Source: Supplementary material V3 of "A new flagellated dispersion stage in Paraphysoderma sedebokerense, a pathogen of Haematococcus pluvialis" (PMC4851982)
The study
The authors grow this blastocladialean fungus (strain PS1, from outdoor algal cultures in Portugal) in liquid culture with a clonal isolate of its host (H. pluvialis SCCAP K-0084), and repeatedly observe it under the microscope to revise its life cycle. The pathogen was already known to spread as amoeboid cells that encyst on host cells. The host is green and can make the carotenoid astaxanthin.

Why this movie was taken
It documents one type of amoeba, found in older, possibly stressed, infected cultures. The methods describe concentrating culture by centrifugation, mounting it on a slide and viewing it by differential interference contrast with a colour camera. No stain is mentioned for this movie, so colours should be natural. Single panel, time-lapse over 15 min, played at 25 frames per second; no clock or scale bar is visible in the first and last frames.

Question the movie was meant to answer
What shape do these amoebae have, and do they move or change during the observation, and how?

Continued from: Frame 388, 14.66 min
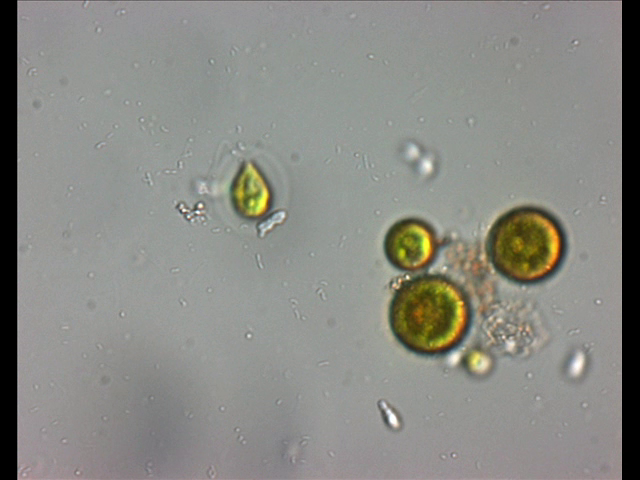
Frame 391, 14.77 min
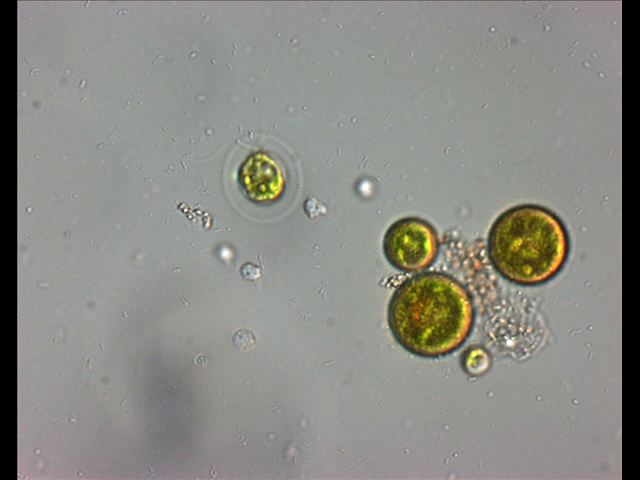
The amoebae have dispersed, and those still in view are compact rather than elongated, but the frames do not show how they got there. Nothing moves until 14.73 minutes, then almost every motile cell changes at once with a focus shift, so a recording gap of unknown length is likely. The body I take to be the host-side amoeba is now short, lobed and outside the matrix, with no cyst left on the alga, which fits brief contact rather than infection. The lower amoeba, the one beyond the granular mass and the lobe by the globule are gone. Two rounded, granular bodies lie below the flagellate, and two blurred round ones lie at another depth, replacing the elongated out-of-focus bodies; they may be amoebae that drew in their pseudopods, newcomers or early cysts, as no wall is resolved.

The flagellate has gone from pear-shaped to nearly round inside an intact matrix: its body is wider but hardly shorter. Tilting would shorten it without widening it, so the protoplast has probably rounded up during the gap, or another flagellate has taken its place. A thread still extends from its anterior, so its flagella are not lost. The walled algae hold position. The globule, now in focus, has a dark rim and partly clear contents, so it may be a small cell, perhaps partly emptied.

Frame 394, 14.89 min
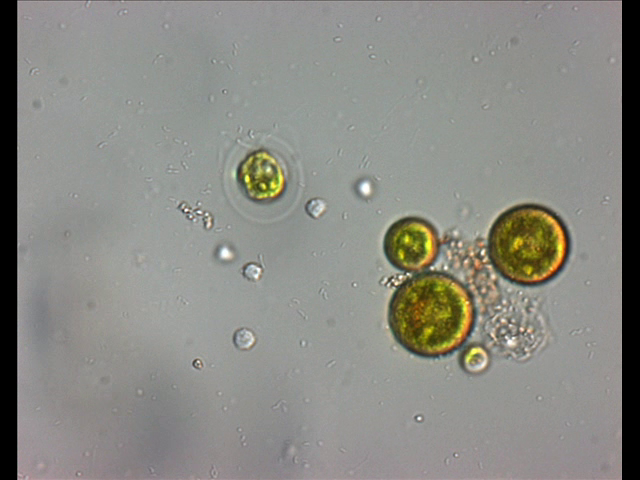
The three free amoeba-like bodies near the flagellate have now all taken a rounded form. The clearest change is in the one just outside the matrix: it withdraws its lobes and becomes a compact sphere almost in place. The two below it also become smoother and more sharply edged, though a focus change could contribute there. All three are close to the diameter a crawling rod would have if it rounded up without losing volume, about twice the rod's width, so they are plausibly the same kind of cell. Loss of pseudopodial protrusion, leaving cortical tension to round the cell, would explain this. In other work, amoebae of this fungus round up as encystment begins on the host, about 30 minutes after meeting it (PMC7912770), but spherical, wall-less spores are also known (PMC6446968). Here no wall is resolved and no host is touched, so encystment, stress on the slide or a resting form all remain possible.

Surrounding bacteria have rearranged too, so another recording gap is likely and the nominal seven seconds may not give the true speed.

The flagellate stays rounded inside its matrix, and a faint thread at its anterior now curves differently, so its flagella are probably still moving. The walled algae and granular mass remain largely unchanged, with no new infection visible.

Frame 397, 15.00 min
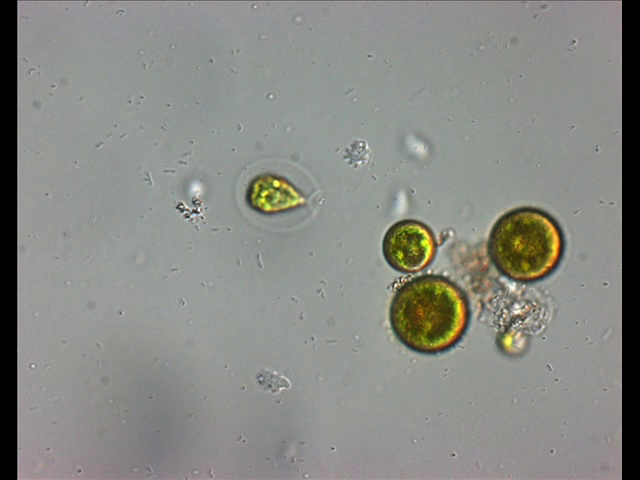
This last frame does not show the amoebae recovering from their rounded state; the recording has looped back to its start. One knobbly and one elongated free amoeba, two out-of-focus bodies above the smallest alga, the globule against the granular mass, and a pear-shaped *Haematococcus* flagellate pointing away from the clump all lie exactly where they did in the opening scene, down to the free bacteria. Living cells that had crawled and changed shape for many minutes could not regain that whole arrangement.

The last new information is therefore the scene at 14.89 minutes. Taken with it, the experiment shows amoebae going from lobed to limax-like crawling, probably by changing the balance between local protrusion and cortical contraction, and ends with smooth, rounded bodies that are probably, but not certainly, the same cells. Whether the rounding leads to encystment remains unknown. The flagellate's matrix stays intact and the walled algae show no new cyst. The stalked body on the smallest alga remains compatible with a cyst and its germ tube, though unproven.

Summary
Amoebae, presumed to be *Paraphysoderma*, share an ageing culture with one *Haematococcus* flagellate, three walled algal cells and bacteria. Two free amoebae begin knobbly and nearly stationary (0–0.3 min), push out blunt pseudopods (0.45 min), crawl slowly (3.6 min), then become fast, slug-shaped rods with one leading front (7.1 min). One gets there by forking its front from about 4.1 min and resorbing one prong by 6.6 min. Clear tips advance before granular cytoplasm follows, probably through frontal actin or pressure-driven protrusion combined with rear contraction.

One amoeba meets the flagellate from about 7.5 min and remains beside it for minutes, without visible cyst or entry. The other repeatedly branches and reverses, then extends and shortens in one place, partly out of focus (8–14.7 min). A third crawls in from about 10.1 min and disappears at a walled alga by 14.7 min. Another separates from the granular mass near 11.9 min.

At 14.89 min three amoeba-like bodies are rounded, after probable recording gaps, and the flagellate's body is rounder too. The 15.00 min frame is the opening scene again, a loop rather than recovery. The walled algae stay unchanged.

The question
These amoebae have no fixed shape, and they both crawl and remodel themselves. They are knobbly at 0.00 min, stout and blunt at 3.64 min, slender or curved at 7.08 and 9.70 min, and either rod-like or compact and pronged at 13.83 min. Crawling usually accompanies an elongated body with one dominant front; several competing lobes usually accompany little travel. They turn by bending the front, replacing it or reversing polarity.

The movie answers shape and movement clearly, but fate only partly: final rounding (14.89 min) could be encystment, stress or a resting form, and the gap hides whether these are the same cells. Some compact forms of the lower amoeba may be rods seen end-on. True size and speed cannot be given without a scale and reliable timing. Species identity rests on the study's culture; later work cites this study for a second, larger amoeba, about 5 µm, in old infected cultures, probably formed by fusion of two (PMC6446968).

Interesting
First, two amoebae changed from near-stationary, lobed cells to fast, single-front crawlers over about seven minutes. This could be recovery from centrifugation and mounting, or spontaneous polarity switching. I am confident of the change, not its cause. Compare gently settled with centrifuged cells, and image labelled actin with and without actin or myosin inhibitors.

Second, an amoeba lingered at the flagellate from about 7.5 min without visible infection. The matrix might hinder attachment, this amoeba type might not be infective, or the cells might lie at different depths. The movie may also simply be too short: with other amoebae of this fungus, attachment and rounding are seen about 30 minutes after mixing and a germ tube after an hour (PMC7912770). That no cyst formed here is fairly secure; what it means, and the physical contact, are less so. Use three-dimensional imaging, wall staining, and longer co-culture with flagellates and walled cells.

Third, lobes grew from the granular mass, one apparently separated, and the yellow-green globule moved back and forth. The mass may be a parasitised host releasing amoebae, or a place where they feed. I am moderately sure amoebae are active there, but not of their origin. Track single infected cells from sporangium onward with a parasite-specific probe.

